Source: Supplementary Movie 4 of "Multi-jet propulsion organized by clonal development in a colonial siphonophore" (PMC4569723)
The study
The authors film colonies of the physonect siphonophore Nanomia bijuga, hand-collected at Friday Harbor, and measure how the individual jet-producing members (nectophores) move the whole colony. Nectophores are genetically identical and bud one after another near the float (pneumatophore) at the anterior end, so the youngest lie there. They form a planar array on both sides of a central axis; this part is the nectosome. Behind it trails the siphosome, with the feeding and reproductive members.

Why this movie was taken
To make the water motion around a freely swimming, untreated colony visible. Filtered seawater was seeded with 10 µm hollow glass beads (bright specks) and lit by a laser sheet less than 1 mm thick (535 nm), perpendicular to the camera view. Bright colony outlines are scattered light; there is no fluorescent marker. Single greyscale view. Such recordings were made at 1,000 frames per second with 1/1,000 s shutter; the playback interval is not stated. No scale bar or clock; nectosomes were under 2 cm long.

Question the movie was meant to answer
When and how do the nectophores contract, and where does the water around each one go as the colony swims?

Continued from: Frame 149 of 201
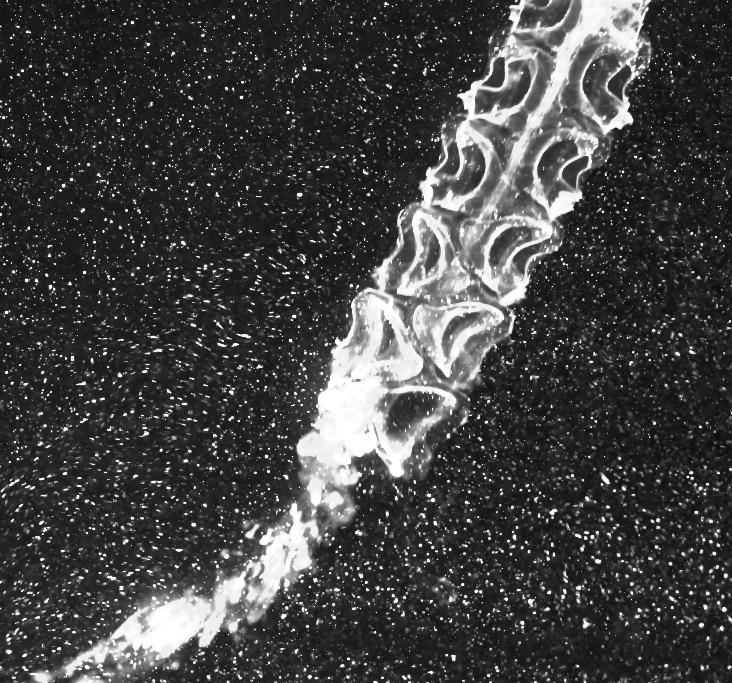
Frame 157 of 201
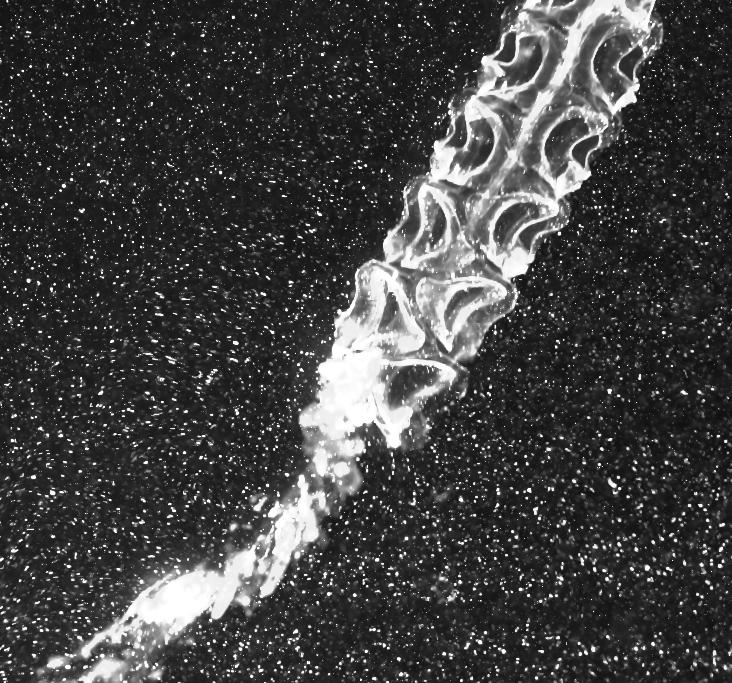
The colony is gliding and slowing, and its nectophores are starting to relax. In the middle bells on both sides, the outer-wall folds become slightly shallower and the cavities a little wider, as expected if subumbrellar tension is falling and the mesoglea is beginning to recoil. The change is small, but it appears in several bells at once. The tissue around several openings also thickens and scatters more light, perhaps as the velum opens ahead of inflow; in this species the velum is reported to widen faster than the bell during refill (PMC6784285). No bead stream clearly enters an opening yet.

The second bell across the stem from the young jetting bell's side and the folded rear bell have only just reached their narrowest. The rearmost cavity still narrows as its outer wall thickens. A late squeeze or a changed section could do this, and the missing jet does not decide between them.

The nectosome advances with no fresh thrust, its front swinging farther away from the young jetting bell's side while its rear goes nearly straight ahead. The siphosome is towed toward the nectosome's path with its curve largely kept. Beside it, the expelled water still circulates, but without renewal, as momentum spreads and dissipates.

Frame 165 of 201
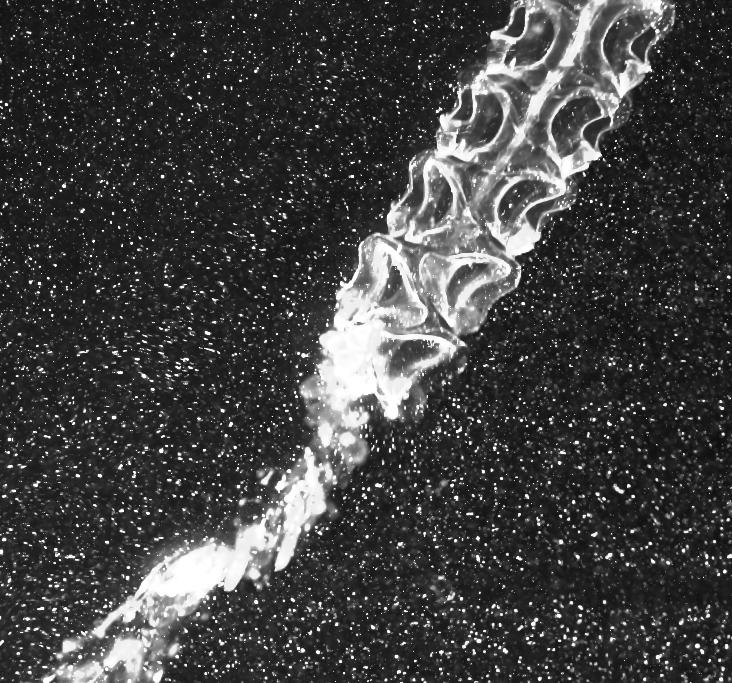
The colony has passed from glide into refill. Cavities become rounder on both sides of the stem and the outer-wall folds flatten, which is what falling subumbrellar tension and mesogleal recoil should produce. All the middle bells widen together, including the pair behind the two foremost visible pairs, and even the folded bell nearest the siphosome across the stem from the young jetting bell begins to open. The third bell on that side, which stopped contracting first, is ahead, while the bell in front of it lags. Refill therefore follows roughly the order in which bells fired and does not simply sweep from front to rear. On the young jetting bell's side, short bead streaks appear just inside openings with no jet outside, so water is probably entering there.

The folded bell on the young bell's side and the rearmost bell keep narrow outlines; they may relax later, or the light sheet may cut them differently.

The nectosome slows gently, and the siphosome, now moving slightly faster, begins to close on it. Early refilling does not brake the glide abruptly. The shed wake beside it continues to weaken and fall behind.

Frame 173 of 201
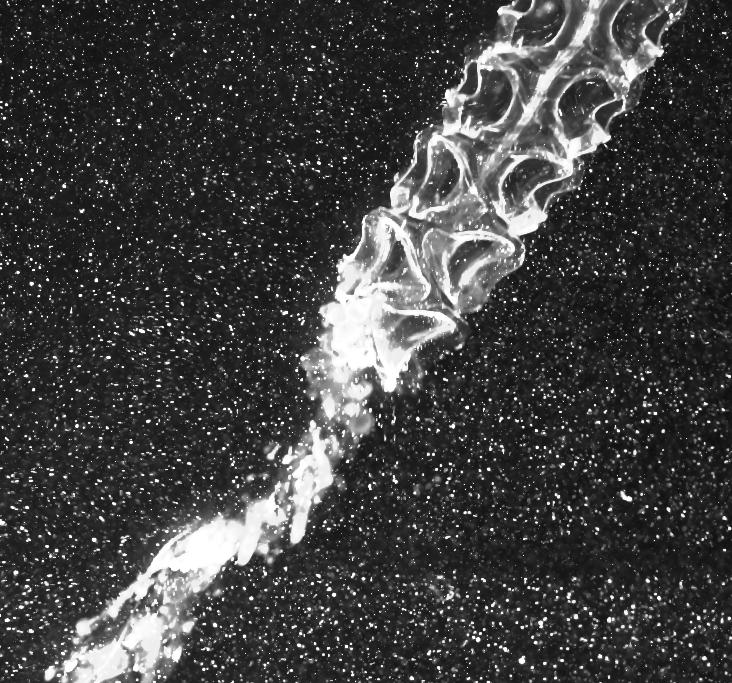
Refilling speeds up along the whole nectosome. All the developed bells still in view behind the front widen at similar rates on both sides of the stem, and most middle cavities are back to about half their starting width as the outer-wall folds relax. The second bell across the stem from the young jetting bell, late to narrow, now widens quickly too. The folded rear bell on that side also gains area but is furthest from full. Falling subumbrellar tension is probably letting the stretched mesoglea recoil and draw water in, with rear bells trailing in extent more than in timing.

In the foremost bells well in view, beads make short curved streaks deep inside the rounding cavities, so incoming water is swirling as it fills them, as reported for refill in this species (PMC6784285). No comparable bead stream appears outside the openings; water may be drawn in slowly from a broad area, which would cost little thrust.

The rearmost bell does not refill; its outline goes on narrowing. The nectosome glides more slowly while the siphosome keeps more of its speed and closes on it, and the old wake keeps fading.

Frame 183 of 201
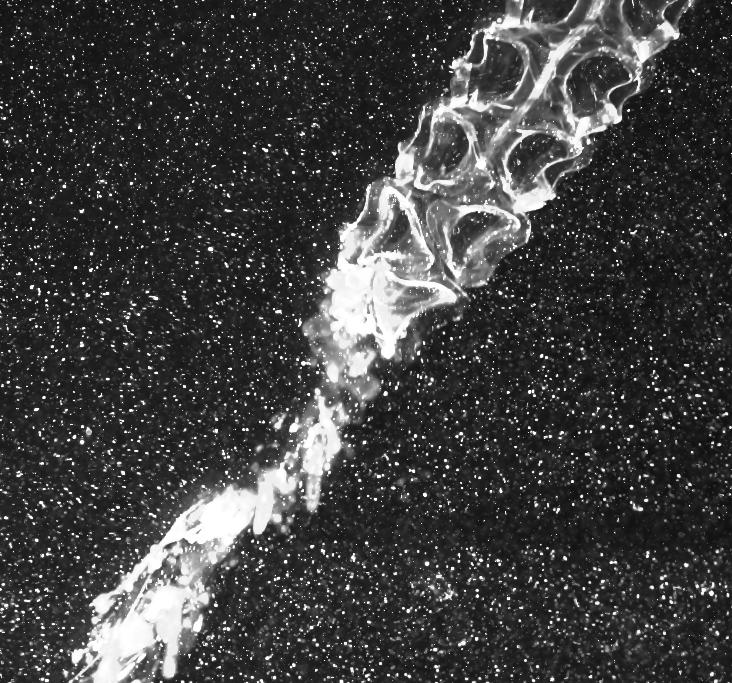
Refill is continuing in all the developed bells while the colony glides and slows. The middle pair nearest the rear is now clearly rounder on both sides as its outer-wall folds flatten, and the bell on the young jetting bell's side is as far open, relative to its start, as the one ahead of it, at about two thirds of full width. The next bell back, across the stem, also gains cavity area, while its partner on the young bell's side stays narrow and triangular. This graded opening fits mesoglea slowly recoiling as subumbrellar muscle lets go, with the rearmost bells trailing, although a slow roll through the light sheet could still add to the difference between sides.

Inside the rounding cavities, bead paths curve from near the opening toward the stem and round, so water is entering and circulating. No concentrated bead stream approaches any opening from outside. Water is probably entering slowly and from many directions, so it would pull little on the colony.

The rearmost bell shows no refill and is still narrowing in the sheet. The siphosome keeps closing on the slowing nectosome while shifting sideways into line behind it, as expected for passive towing and coasting.

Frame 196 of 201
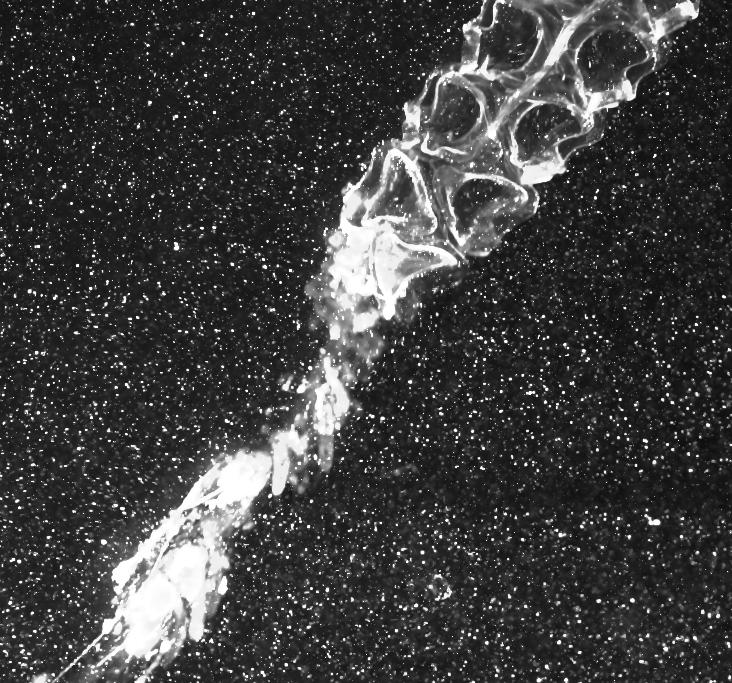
Refilling is continuing while the colony glides. The pair that was already rounding gains more cavity area on both sides of the stem, the middle bells reaching about two thirds to four fifths of their starting width. The folded bell behind them, across from the young jetting bell's side, also opens, while its triangular partner widens slightly at most. Mesogleal recoil is probably still outpacing falling muscle tension, and the outer folds that remain suggest that these bells are not yet full. In the foremost visible bells on both sides, beads just inside the opening move inward toward the stem while no jet forms outside, which shows inflow.

The flank on the young bell's side advances farther than the opposite flank, so the nectosome is still turning away from the young bell, at about the same rate as earlier in the glide. The siphosome goes on closing on the nectosome, which probably slows from drag, perhaps with some from refilling, while the siphosome coasts behind or its stretched stem shortens. Thin threads trail straight behind it, probably tentacles drawn out by the flow. The rearmost bell still shows no refill.

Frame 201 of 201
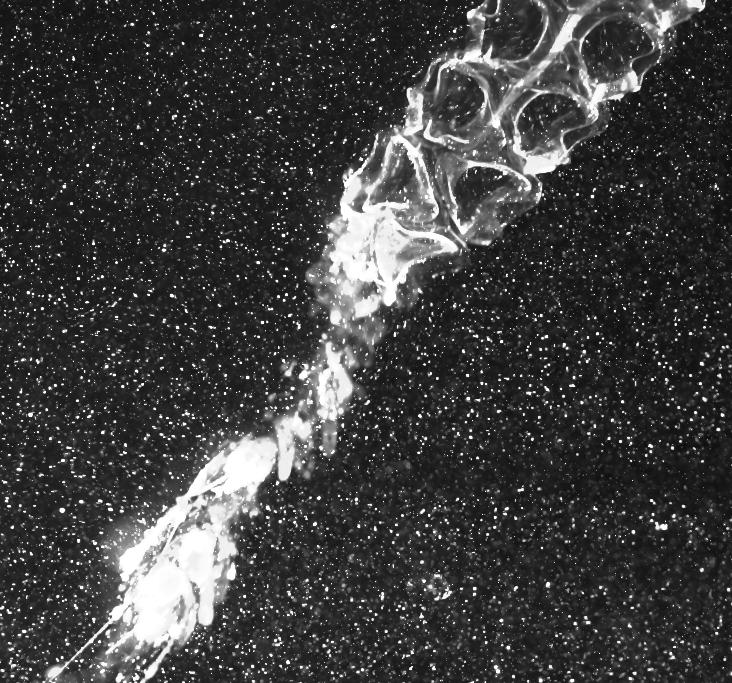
The colony ends the movie still gliding and refilling, before any second contraction. Its bells change little over this short interval: the middle pair stays broad and rounded and widens a trifle, the folded bell behind it gains little if any area, and its triangular partner stays narrow. No jet leaves any opening. Mesogleal recoil is therefore probably slowing as the middle bells near full size, or nearly balanced by remaining muscle tension in the rear bells. The rearmost bell again shows no refill.

The flank on the young jetting bell's side still advances slightly farther than the other, so the turn continues without visible thrust. The siphosome again gains a little on the nectosome, as expected if the nectosome slows while the towed part coasts.

Across this one cycle, the bells fired nearly together, middle ones first, squeezed for more than a hundred frames, then refilled gradually in roughly the order they had fired, with the rear bells trailing. Older jets mainly pushed the colony ahead. The young bell's sideways jet may have started the turn, but most of the turning came later, while no jet from it was visible, so another torque must have helped.

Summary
*Nanomia* swims by muscular squeezing and, probably, elastic refilling of cloned bells on one stem. No playback interval is given, so times are frame numbers. At frame 1 the bells are full. Around 22-33 bells on both sides begin jetting, the third pair first and the young front bell within about ten frames, fitting a conducted signal. The squeeze is long: middle cavities narrow almost steadily from about 27 to 133 and bottom out at 140-155, at a third to two fifths of their starting width. The colony accelerates until about 121-125, holds speed briefly, then slows by roughly a third. Visible jets fade from about 90 because they probably leave the thin sheet; the water inside the bells still moves toward the openings until about 130.

From about 145 the bells recoil and refill, reaching about two thirds to four fifths of starting width in the middle of the nectosome by 201, with rear bells trailing. The rearmost bell folds inward from about 100 and never reopens in view. The float bends and leaves view, the siphosome is towed and closes up during the glide, and no second contraction follows.

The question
Largely answered for expulsion. Each bell folds its outer wall while the wall facing the stem stays nearly still, and ejects through a narrow opening at its outer rear corner. Older bells send thin jets about 50 degrees off the rearward axis on both sides, giving mainly thrust; these broaden into slow, curling wake. The young front bell jets more sideways, about 60-65 degrees off it. Directly behind the nectosome, water is dragged forward after the colony. During refill (about 160-201) beads just inside openings move toward the stem and circulate in the rounding cavities, so water enters by the same openings; its path outside stays unresolved, with no concentrated inflow stream. One cycle in one thin sheet cannot exclude jets outside the sheet.

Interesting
1. The colony kept accelerating for about 30 frames after most jets had faded from the sheet, while cavities on both sides kept shrinking. A jet missing from a thin sheet is therefore not a bell at rest. High confidence in the timing; volumetric particle tracking would show the missing jets.

2. Only about one of the roughly 24 degrees of turn occurs by frame 81. The turn rate then rises to about 0.2 degrees per frame and holds to the end. In the authors' recording of a turn driven by one apical bell, rotation slows about fivefold as that bell finishes contracting, so momentum alone is unlikely here. Meanwhile the colony travels on almost its original line, lying increasingly across its path. Drag from the curved siphosome, sideways flow on the tilted nectosome or unequal unseen jets could supply torque. Compare turns with and without a siphosome, or with the young bell silenced, alongside a force model.

3. Bells that fire first tend to stop and refill first: the third bell on the side opposite the young jetting bell begins narrowing at about 27 and reopens after 140; the one in front of it begins at about 35 and reopens after 152. Similar contraction lengths would make this order follow from small starting delays, with no front-to-rear wave needed. The rearmost bell is the exception, and a changed light-sheet section could explain it. Moderate confidence; track three-dimensional cavity volume over several cycles.

